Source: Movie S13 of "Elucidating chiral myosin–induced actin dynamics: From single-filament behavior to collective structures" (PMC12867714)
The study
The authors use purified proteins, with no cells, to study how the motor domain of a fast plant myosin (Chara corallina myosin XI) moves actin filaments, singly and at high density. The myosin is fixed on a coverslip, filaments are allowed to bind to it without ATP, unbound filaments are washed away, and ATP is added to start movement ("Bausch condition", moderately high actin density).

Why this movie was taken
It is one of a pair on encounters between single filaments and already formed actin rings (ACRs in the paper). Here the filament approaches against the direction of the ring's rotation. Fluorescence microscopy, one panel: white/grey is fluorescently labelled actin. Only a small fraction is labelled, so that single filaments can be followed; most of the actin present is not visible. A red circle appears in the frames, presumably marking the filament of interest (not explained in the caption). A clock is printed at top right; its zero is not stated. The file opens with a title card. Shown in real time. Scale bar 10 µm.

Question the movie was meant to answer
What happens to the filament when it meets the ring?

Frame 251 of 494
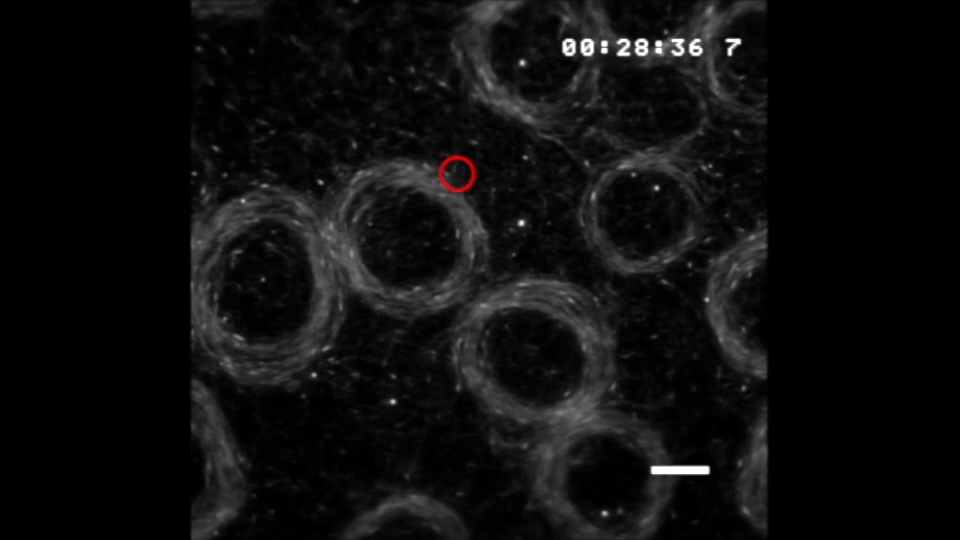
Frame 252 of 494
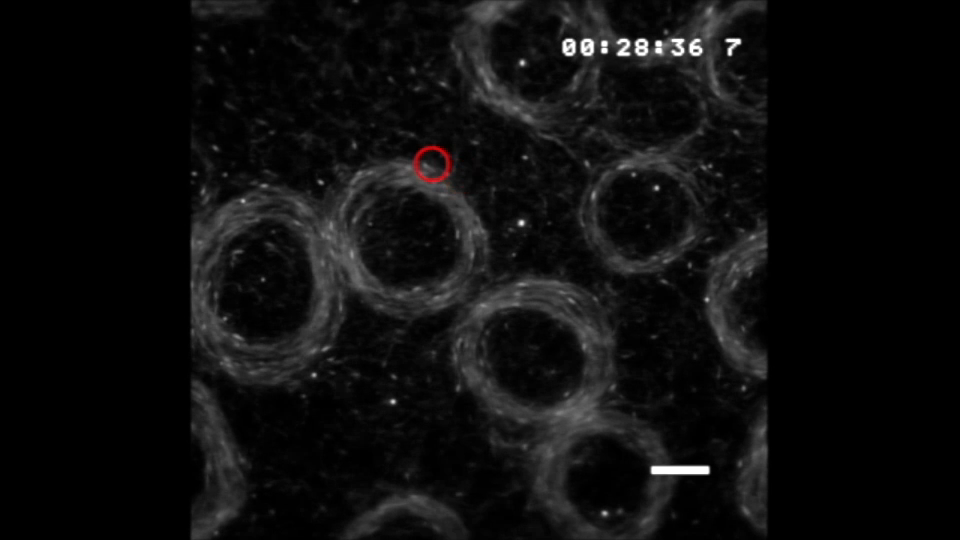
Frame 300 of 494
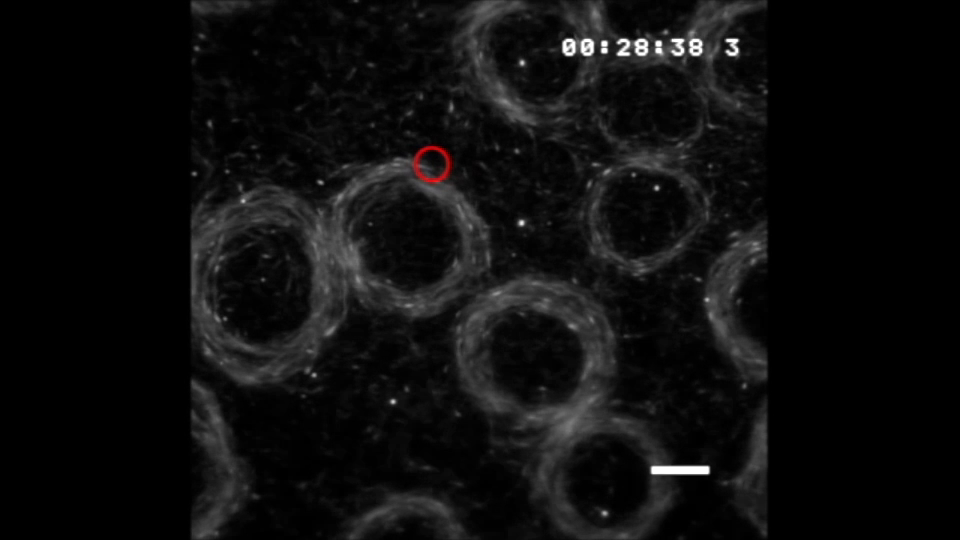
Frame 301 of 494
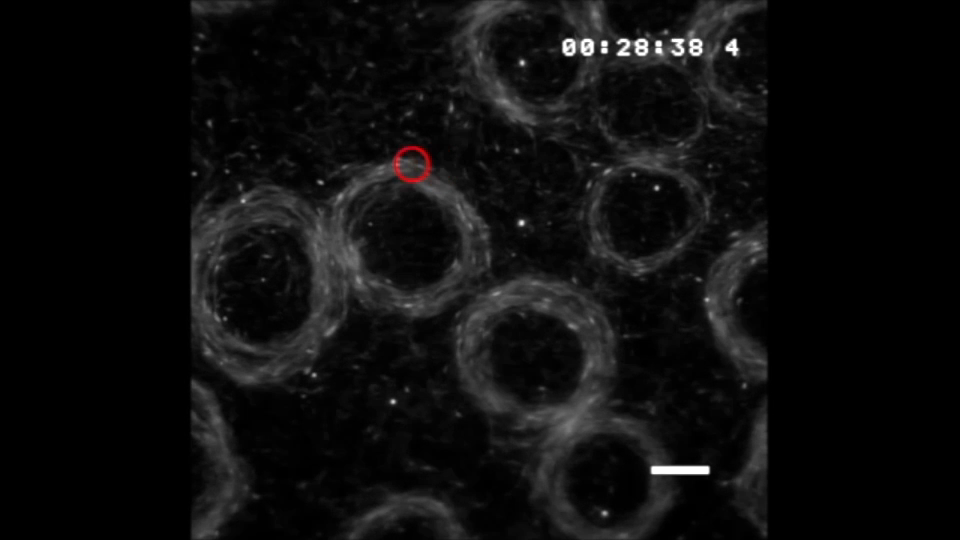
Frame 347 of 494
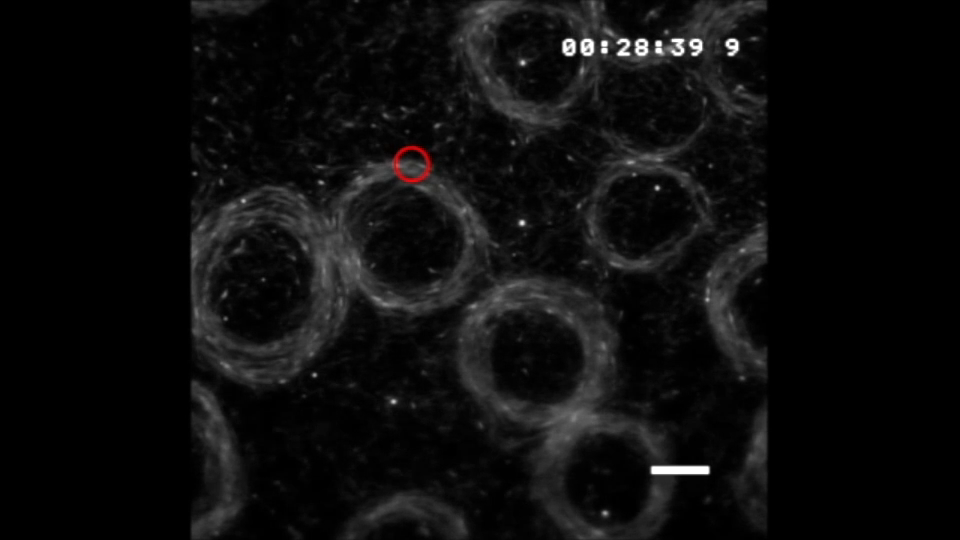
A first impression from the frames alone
The filament follows the rim against the sign of its own chiral bias, then leaves where the rim curves away. Seen: the filament's path bends counterclockwise with the rim for roughly 20 µm, then comes off as the rim bends toward the neighbouring ring. Known from the authors' description: single filaments on this motor curve clockwise, which here would turn it away from the ring. Inference: antiparallel contact with outer ring actin supplies a weak, polarity-independent (nematic) steering that outcompetes the motor's bias for a while. Release could mark the point where bias plus rim curvature exceeds guidance. If so, capture would differ between co-rotating and counter-rotating arrivals because bias turns one into the ring and the other out of it, with no need for different collision forces.

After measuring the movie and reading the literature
Turned-away actin filament first rides ring's edge backwards
In the one encounter followed, an actin filament that met a clockwise-turning actin ring head-on did not bounce straight off but slid about 20 micrometres along the ring's edge the wrong way, bending opposite to its motor's usual curl, before leaving; in the nine rings measured, wrong-way filaments were a larger share at the outer edge than in the ring's middle.

Three tests the idea needs are missing or went against it. No ring made with a non-chiral motor was available, rim rides of other filaments were not counted, and the rim is not measurably tighter where this filament leaves.

On this fast plant myosin, lone actin filaments tend to curl clockwise, and crowded ones build clockwise-turning rings. The paper says arrivals against the rotation are usually repelled on contact and uses this movie as its example. The one marked filament does something slower. It comes in straight, turns clockwise about 35° at contact, then rides the rim counterclockwise for about 18 µm at a steady 2.8-3.1 µm/s. Its path is an arc of 16 µm radius, near that of the rim and opposite in sign to the average free filament, 5°/µm clockwise, though 27 of 90 longer free tracks also ran net counterclockwise. In kymographs it forms one diagonal line despite gaps under the burned-in circle. It then swings outward beside the neighbouring ring.

Does the bias decide who stays? Pooled tracks from eight rings in two movies give half of that. Counterclockwise runners drift outward at the rim, 0.12 µm per µm travelled. Clockwise runners drift inward only deeper in the ring; near the edge, where capture happens, no drift is measurable. Stay on the rim came out equal, 1.8 versus 2.0 µm median, which was the first reader's own refuting outcome, although tracks break too often to rely on it.

The best account remains that alignment with rim filaments holds the counter-runner while its bias helps peel it off. The path is seen; the cause is not. Most actin is dark, and counterclockwise filaments are plentiful in the outer half of this ring, so it may be following a lane of its own polarity. The authors' simulation already combines chiral torque with nematic alignment, Fig. 3G pictures the ride without naming it, and edge following by circle swimmers is known in theory.

What seems unreported is where the wrong-way filaments are. Their share rises from mid-ring to the outer edge in 9 of 9 rings. Pooled tracking gives 11% deep inside, 35% in the last micrometre and 64% just outside, against 49.5% on ring-free control circles. The stronger claim, a counterclockwise majority outside, holds in 7 of 8 rings by tracking but only 4 of 9 by kymograph area, so it stays open. Absorption of clockwise arrivals, or clockwise circlers passing any disc, could produce the same profile. Simulated rings with alignment switched off, or longer tracks at sparser labelling, would separate these.

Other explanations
1. Following a pre-existing CCW lane in the outer rim (parallel contact), about 0.3. For: bright CCW tracks on the same rim, high CCW share in the outer half of this ring sector. Against: the dark majority cannot be read. Compatible with the main account of release.
2. Steric sliding on a dense bundle, the authors' 'repelled', about 0.1 alone. For: abrupt clockwise turn at contact. Against: pure repulsion should not bend a clockwise-biased filament round a convex rim for 18 µm.
3. Chance counterclockwise wander, about 0.05. For: 11 of 90 longer free tracks curve CCW more tightly than 3.8°/µm. Against: concentric arc, residual 0.6 px over 18 µm.
4. Mis-linked spots under the red circle, about 0.1 for some stretch. For: short hidden gaps, close neighbours. Against: one straight line in the kymograph.
5. For the population pattern only: a plain orbit effect (clockwise circlers beside any excluded disc pass it in the CCW sense), or selective removal of CW arrivals into the ring. Not separated from each other or from bias-driven expulsion.

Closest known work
Nearest opened: PMC12867714 (source). Same event pictured, outcome counts, CCW lanes, simulation with chirality plus nematic alignment; differs in calling it repulsion, with no rim-ride path, drift or radial profile.
PMC6336149 (passages opened): ideal circle swimmers attach to obstacles, follow the edge, then leave into circular orbits; same general kind, but a model with an imposed following sense and random exit angle, and no ring of filaments.
PMC7749307 (passages opened): polar and nematic actin patterns interconvert, theory; alignment, no chirality or rings.
PMC5489493 and PMC9894751 (search openings only): actin collective motion seeded by acute-angle collisions; microtubules steered by a passive actin nematic.
Left as new: the measured rim ride of this one filament, and the rise in wrong-way share toward the outer edge of these rings.

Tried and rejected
Release at a tighter bend of the rim: edge fits noisy and not different. First drift estimate used radius from the ring centre, which an oval ring could fake with opposite signs for the two directions; replaced by distance to the local edge, after which the inward drift of CW runners near the rim disappeared. Longer stay for CW runners: not found, but tracks break often. Direction lean of the method: 249 background circles gave 49.5% CCW, n = 2217 segments, though single circles scatter widely (SD 25%). CCW-majority fringe in every ring: rejected; kymograph area exceeded 50% in 4 of 9 rings and energy in 6 of 9. Farther out the tracked excess fades: 63% at 2-4 µm (5 of 8 rings), 54% at 4-7 µm (interval includes 50%).

